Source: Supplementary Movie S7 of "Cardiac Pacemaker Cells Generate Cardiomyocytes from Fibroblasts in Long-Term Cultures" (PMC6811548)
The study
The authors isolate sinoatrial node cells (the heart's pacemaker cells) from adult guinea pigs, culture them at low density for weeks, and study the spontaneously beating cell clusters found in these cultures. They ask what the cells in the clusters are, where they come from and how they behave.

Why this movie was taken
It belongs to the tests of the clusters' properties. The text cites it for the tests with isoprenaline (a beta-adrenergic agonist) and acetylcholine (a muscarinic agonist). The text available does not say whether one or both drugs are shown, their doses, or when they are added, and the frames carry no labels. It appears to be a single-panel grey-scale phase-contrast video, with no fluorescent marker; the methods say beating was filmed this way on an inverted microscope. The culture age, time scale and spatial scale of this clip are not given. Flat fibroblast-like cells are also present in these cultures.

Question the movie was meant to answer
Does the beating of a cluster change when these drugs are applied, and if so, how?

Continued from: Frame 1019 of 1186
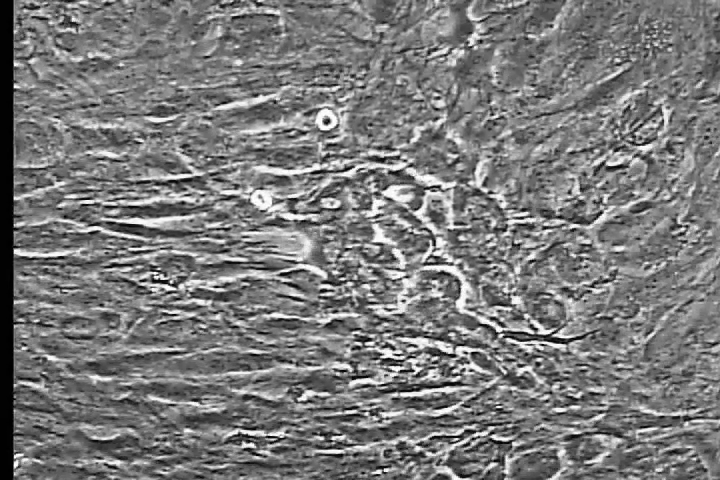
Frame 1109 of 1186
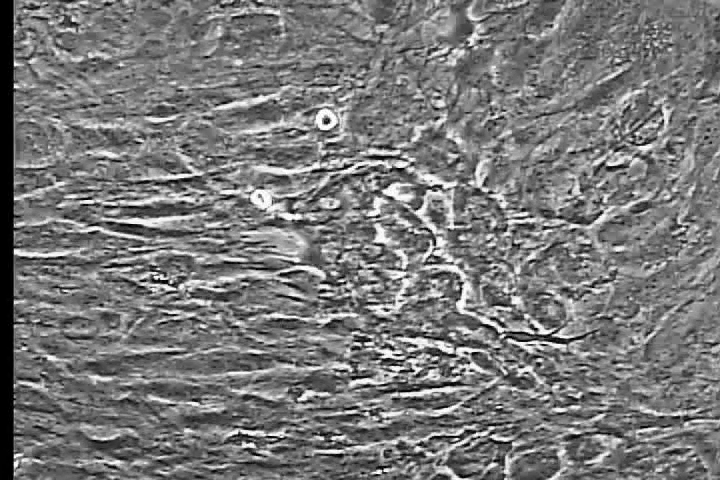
The cluster keeps beating steadily under the forskolin label, so its recovery is more than a brief burst. The streaked cell's blunt end withdraws from its advanced position as the knot relaxes, and eight further twitches follow at the same 10 to 11 frame spacing, with the tip withdrawn again by the end. During the twitches, the strand, the cell's tip and the arched border inside the knot move together. The cells still seem to move as a coupled unit, and each relaxation returns to the same resting layout, so calcium is probably cleared from the myofilaments between beats.

A stretch of similar length held no beat at all under acetylcholine, and fewer than seven would be expected at the untreated rate. The cluster is therefore not just freed from inhibition but running about 25% above its own control rate, which fits raised cAMP steepening diastolic depolarisation. Residual isoprenaline or a rebound after acetylcholine could also contribute, since no vehicle control is shown. The excursions are no larger than in the control, so the movie gives no evidence of stronger contraction.

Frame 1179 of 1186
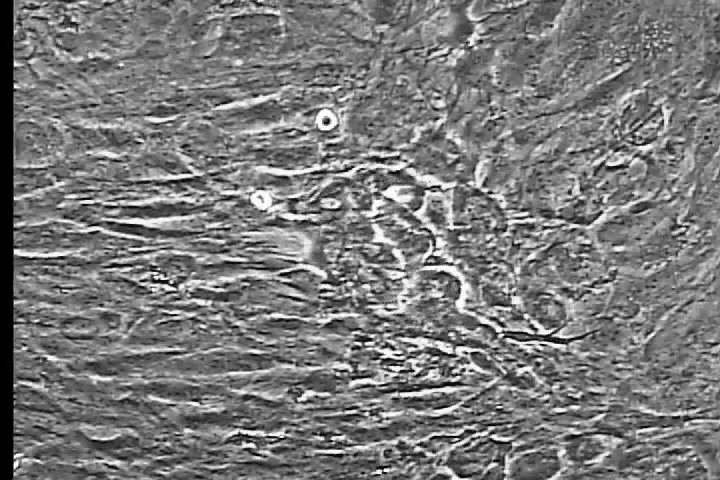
The cluster is still beating regularly under forskolin as the clip nears its end. It twitches seven times in this interval, with no pause and no change from the 10 to 11 frame spacing it has kept since the segment began. The last twitch is in progress now, with the streaked cell's tip advanced and the strand and arched border displaced too, so contraction is again shared across much of the knot.

A steady cycle this long into the segment suggests that one dominant pacemaker still drives the knot, and that recovery from the arrest is stable rather than intermittent.

Overall, the same cluster beat once per 13 frames untreated, once per 9 to 10 under isoprenaline, not at all under acetylcholine, and once per 10 to 11 under forskolin. That fits beta-adrenergic acceleration, reversible muscarinic inhibition, probably through GIRK channels and lowered cAMP, and cAMP-driven recovery above the untreated rate. Without documented washout or a vehicle control, forskolin's own share of the restart remains unproven.

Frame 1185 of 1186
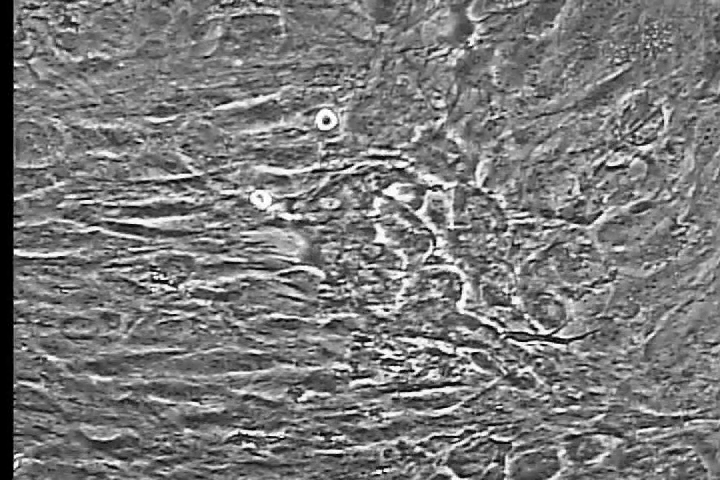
The cluster relaxes from the twitch caught in the last note and ends the clip at rest. The streaked cell's blunt end draws back from the knot, and the overlying strand and the arched border return toward their resting layout. Most of this happens within the first two frames, and the cells then stay nearly still.

The shared return suggests that calcium is being cleared from the myofilaments across the knot, by SERCA and sodium-calcium exchange in native pacemaker cells, while passive neighbours recoil elastically. Under forskolin, PKA acting on phospholamban could hasten this, but each twitch lasts roughly three frames with or without drug, and any difference is too small for this sampling, so faster relaxation cannot be claimed.

The cluster thus still contracts and returns to its resting layout at the end, with no sign of contracture. This final stillness is shorter than the usual rest between beats, so it is diastole and not renewed arrest.

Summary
A knot of closely packed cells, within a sheet grown from guinea-pig sinoatrial node, contracts as a unit. In native pacemaker cells, funny and calcium currents, with calcium cycling, depolarise the membrane to threshold. Calcium then drives shortening, and gap junctions spread the beat; this movie shows only the movement.

Title cards divide the clip into four recordings of the same cluster. In the control (frames 93–295) it beats regularly, once per 13.2 frames. Under isoprenaline (391–593) it beats once per 9.5 frames. Under acetylcholine (687–889) it stays relaxed and makes no beat, as expected if M2 receptors open GIRK channels and lower cAMP. Under forskolin (985–1185) it is beating within the first few frames and holds one beat per 10.6 to 10.7 frames to the end. In each beat the overlying strand, the blunt end of a streaked neighbouring cell and the borders inside the knot move together.

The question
Yes, for both drugs. Isoprenaline raises the rate by about 40% over the control, mostly by shortening the rest between twitches, with the excursion unchanged. This fits beta receptors raising cAMP and steepening diastolic depolarisation, and agrees with isolated guinea-pig sinoatrial cells, where beta stimulation shortens the cycle (PMC5612473). Acetylcholine stops visible beating for the whole segment, long enough for about 15 control beats or 21 isoprenaline beats. Loss of isoprenaline alone cannot explain this, because the cluster beat without it. Beating under forskolin, about 25% above control, shows that the arrest was reversible and not cell death.

The rate comparison assumes that all segments play at one speed; absolute rates need the frame rate of the original video. The movie shows one cluster and no dose, time of addition, washout, atropine or vehicle control.

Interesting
1. Beating returned under forskolin, which acts downstream of beta receptors, and ran faster than the untreated rate though not faster than under isoprenaline. Raised cAMP may overcome muscarinic inhibition, or acetylcholine may have been washed out first. I am confident of the recovery and the rate but not of what restarted it. Adding forskolin with acetylcholine still present, against washout alone, and repeating it with the GIRK blocker tertiapin-Q, would test this.

2. The streaked cell at the spindle-cell flank moves with the knot, without resolvable lag. It could be a coupled muscle cell or a fibroblast-like cell pulled passively. The shared movement is clear; the cell's identity is not. Calcium or voltage imaging, then staining for sarcomeric proteins, HCN4 and connexins, would distinguish them; cutting its contact with the knot would test passive pulling.

3. Isoprenaline and forskolin quicken the beat without visibly enlarging the twitch. The cells may have little sarcoplasmic reticulum to load after weeks in culture, or the surrounding sheet may limit how far they can shorten. My confidence in the mechanism is low because phase contrast reports displacement and not force. Calcium transients and traction force, measured before and during each drug, would separate these.

4. The bright borders inside the knot at rest differ between recordings: the loop and arch are clear in control and isoprenaline, and the arch is faint under acetylcholine and clear again under forskolin. Beat phase is not the cause, since rests alone were compared. Cells may have rearranged or lost resting tone, but flat cells well away from the knot changed as well, so focus, fluid level or elapsed time probably contributes. Continuous imaging at fixed focus would test this.

